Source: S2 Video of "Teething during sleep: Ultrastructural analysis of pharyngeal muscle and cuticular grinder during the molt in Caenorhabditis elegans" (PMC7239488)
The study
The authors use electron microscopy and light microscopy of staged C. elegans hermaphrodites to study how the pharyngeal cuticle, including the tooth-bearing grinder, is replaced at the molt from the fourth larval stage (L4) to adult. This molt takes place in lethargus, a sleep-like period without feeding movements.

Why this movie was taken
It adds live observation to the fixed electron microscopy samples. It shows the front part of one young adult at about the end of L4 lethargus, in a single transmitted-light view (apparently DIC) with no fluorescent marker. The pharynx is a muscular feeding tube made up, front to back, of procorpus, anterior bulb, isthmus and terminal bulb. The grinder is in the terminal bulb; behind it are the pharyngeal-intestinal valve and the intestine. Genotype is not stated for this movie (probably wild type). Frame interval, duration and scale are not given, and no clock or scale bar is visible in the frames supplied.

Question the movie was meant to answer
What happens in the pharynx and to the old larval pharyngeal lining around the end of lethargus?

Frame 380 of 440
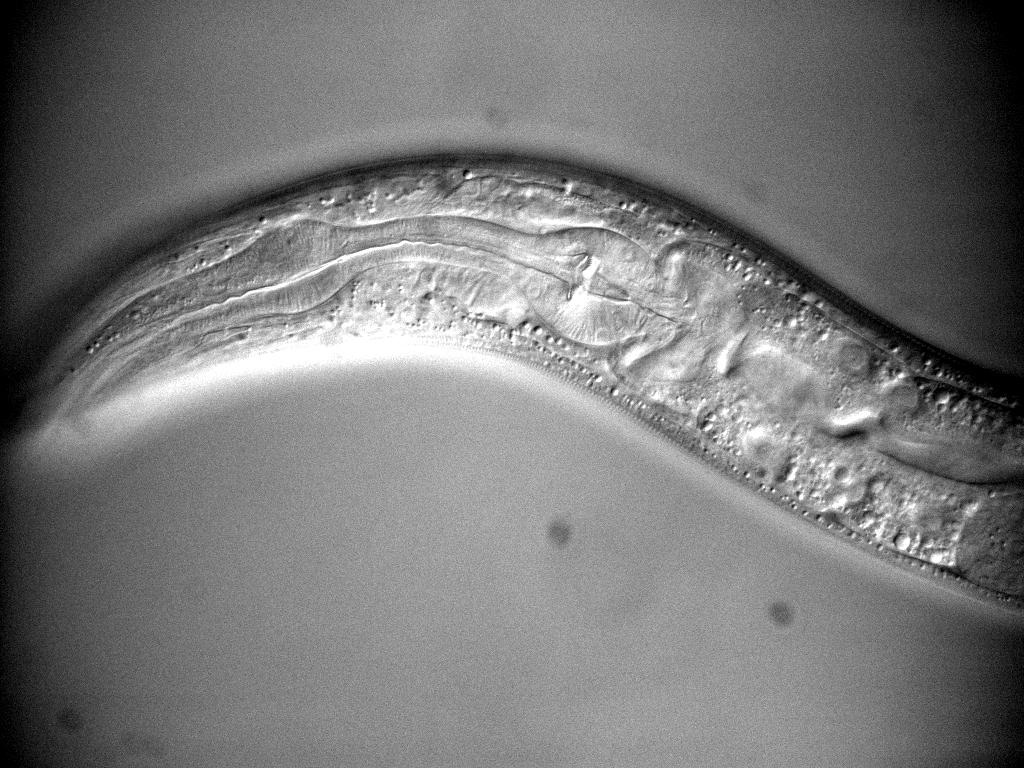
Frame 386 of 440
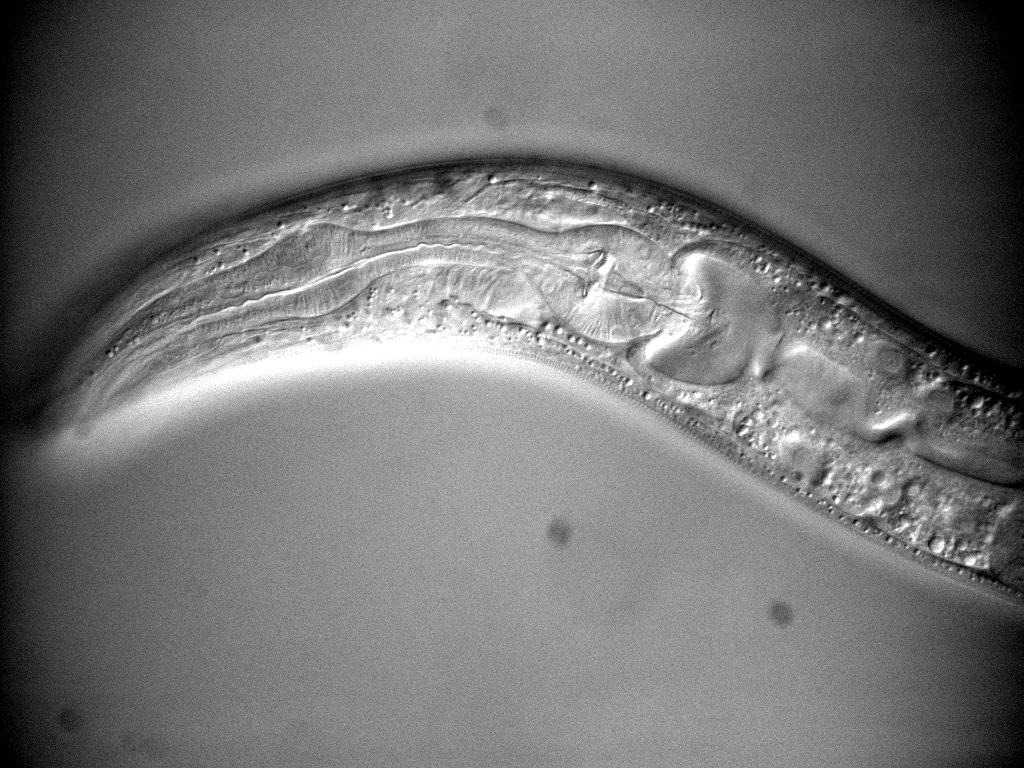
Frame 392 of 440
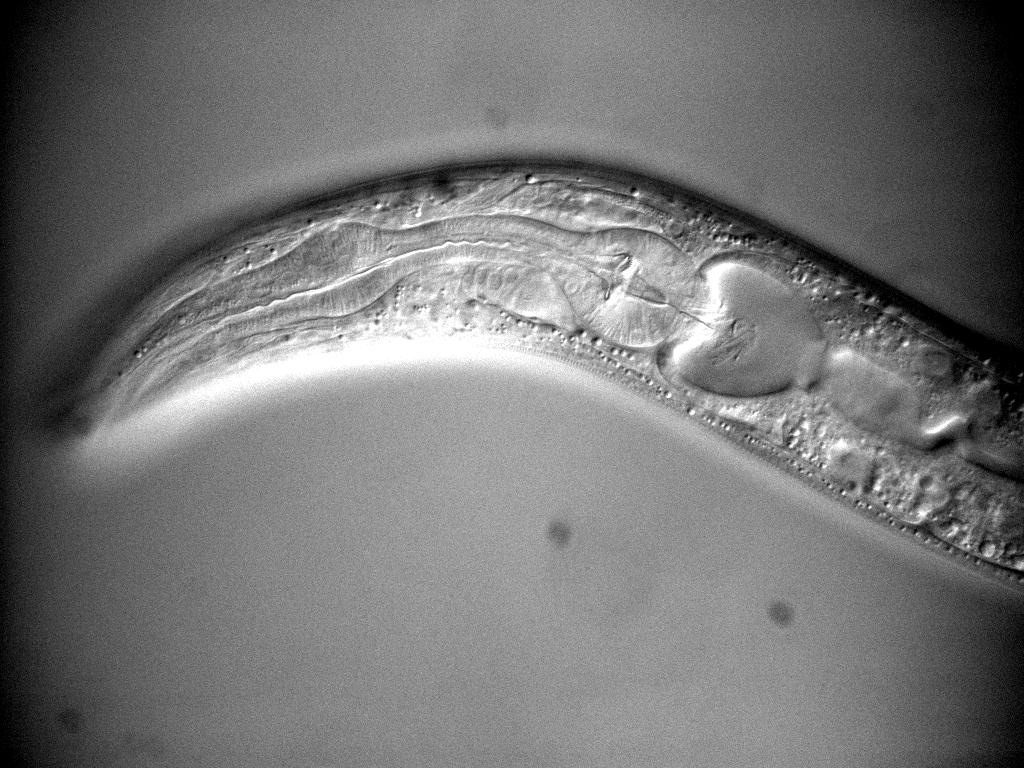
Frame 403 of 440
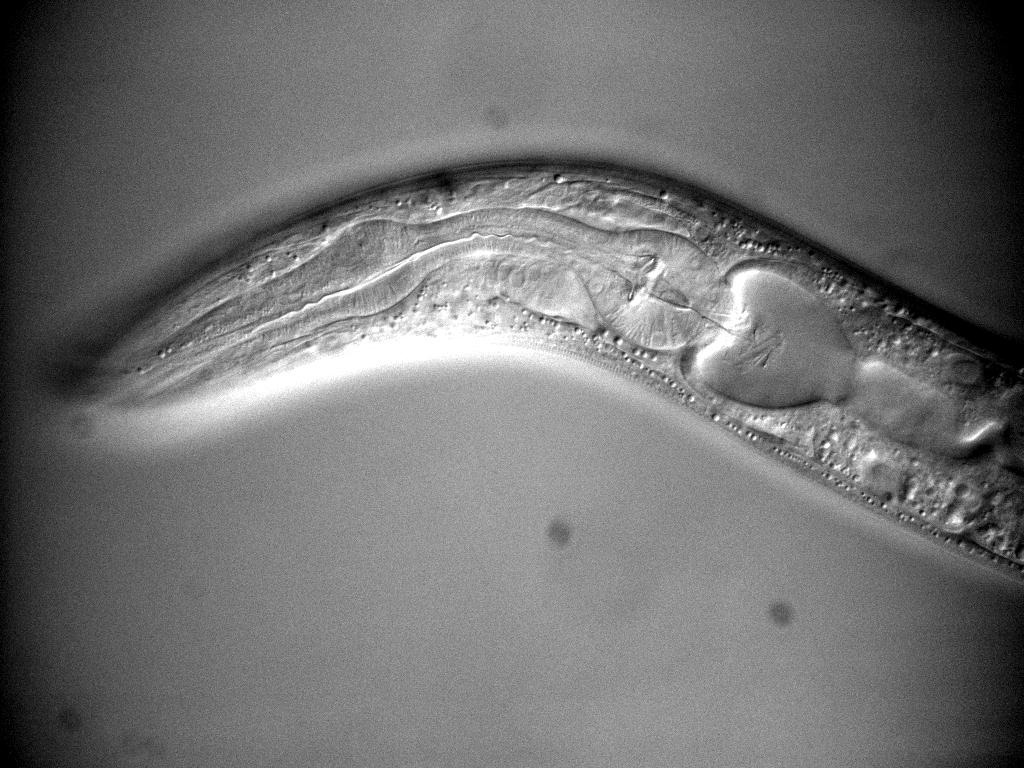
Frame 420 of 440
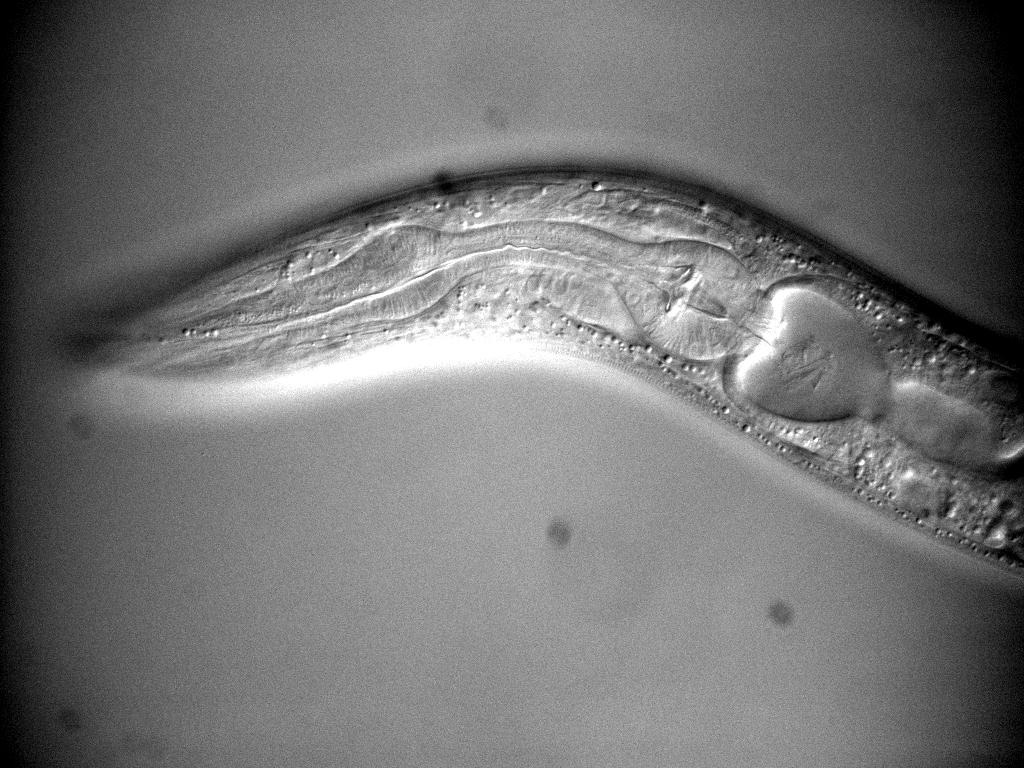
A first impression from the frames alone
The collapsed front gut suddenly inflates from rear to front without a bulb beat. Seen: folded at frame 380, the chamber beside the valve is a smooth, rounded chamber by 386-392. The spaces behind it open a few frames earlier, and no bulb beat occurs between 376 and 396. Gut tissue also moves tailward farther than the bulb. Inference: fluid is being pushed forward, probably by body-wall contraction out of view, perhaps the first defecation contraction after lethargus. Known: defecation is suspended in L4 lethargus (PMC4657007). The chamber stays full to frame 440 with no visible anterior squeeze, so a complete defecation cycle is not shown. Backward crawling or another body contraction could also do this.

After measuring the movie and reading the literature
Newly molted worm's front gut inflates from behind
In one worm just out of its last molt, the collapsed front gut suddenly filled from the tail side between two beats of the throat pump, probably the opening step of an ordinary defecation cycle, although the tail was not in view.

What cannot be tested comes first. The tail is out of view, there is no calcium sensor or tracer, the frame rate is not stated, and the paper's other movie shows no gut. The cause of what follows is therefore inferred, from one event in one animal.

A worm leaving its last larval sleep is already pumping its throat when the movie begins, but the gut chamber beside the pharyngeal-intestinal valve is folded shut. It stays shut through all 25 bulb beats before frame 375 (focus is poor at about 60-115). Then, once, it fills.

The filling is real and runs forward. With the gut held still digitally, the rear lumen opens first (well advanced by 377), the second chamber next (about 379) and the front chamber last (382-384), rounded by 390-392. The fluid-like fraction behind the bulb goes from at most 0.058 over frames 1-375 to 0.57 at 405. Bulb beats at 375 and 396 flank it and none falls within. The gut moves tailward 125 px and the bulb 81, while debris outside hardly moves. Tissue stays sharp as the wall unfolds.

The likeliest cause is ordinary. In a defecation cycle the tail-end body wall contracts and pushes gut contents into the front gut, as shown by DIC in fed wild-type worms, and worms tend to back up between the two body contractions. I give this about 65%.

Several measurements weaken it. The filling coincides with the movie's first large tailward pull; earlier large shifts were headward, so no earlier backward pull exists as a control. A second pull at 409-429 added no filling, but the chamber was already full. The bulb-to-gut distance had shortened before the event, so part of its later growth is recovery. No anterior contraction appears by frame 440; it normally comes after 4.5 s, probably beyond the footage. Backward crawling or another contraction therefore remains a serious rival, at about 30%. Swallowing is unlikely: the order is wrong and 25 of 25 beats failed to fill the chamber.

Suspension of defecation in lethargus is known, but nothing shows this was the first cycle after it.

The source paper uses the movie to show old cuticle being swallowed and, in the passages read, does not describe inflation; the seven figures opened do not show it. What is new is only the setting: a known flow seen in a worm just out of the molt, starting from a collapsed front gut.

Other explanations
1. Backward crawling or another contraction behind the view, with no defecation cycle (about 30%, raised). For: filling coincides with the movie's first large tailward pull. Before frame 370 the greatest tailward gut shift was 3 px in 20 frames, against 119 in the event; the earlier large shifts (about 210-230 and 335-350) were headward. So there is no earlier backward pull to act as a control, and my first report was wrong to use them as one. A second pull at 409-429 (bulb +61 px in 20 frames) did not add filling (0.57 to about 0.5), but the chamber was already full, so it decides little.
2. Fluid swallowed by the pharynx (about 3%). For: a beat at 375 just precedes. Against: rear fills first, no beat during filling, 25 of 25 earlier beats left it shut.
3. Focus change or rotation (about 2%). Against: tissue stays sharp and trackable while the wall unfolds.

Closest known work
Nearest: PMC9492717 (opened, passages; its movies not viewed): DIC of wild-type L4/young adults, posterior contraction drives retrograde flow and contents accumulate in the anterior intestine. Same direction and outcome; differs in fed worms, whole gut in view, not timed to the molt. Left as new: only the setting, one worm just out of L4 lethargus whose front lumen starts collapsed.
PMC4657007 (opened, passages): defecation suspended in L4 lethargus, longer period just before and after, 4.5 s between contractions, backward motion between them. No lumen imaging in the passages read.
PMC4232772 (opened, passages): grinder growth at the molt; no gut inflation found.
PMC6952083, PMC9374441 (abstracts only): lumen pH and defecation.
Searches: checks.

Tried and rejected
Earlier body shifts as a control for backward pulling: rejected, they were headward. Second pull (409-429) as a control: inconclusive, chamber already full. Smooth-component area: rejected, jumps at 396 as chambers merge (7,565 to 13,444 px) and falls at 426 with debris; window fraction used instead. A special pumping pause: rejected. Anterior squeeze: none seen to 440.

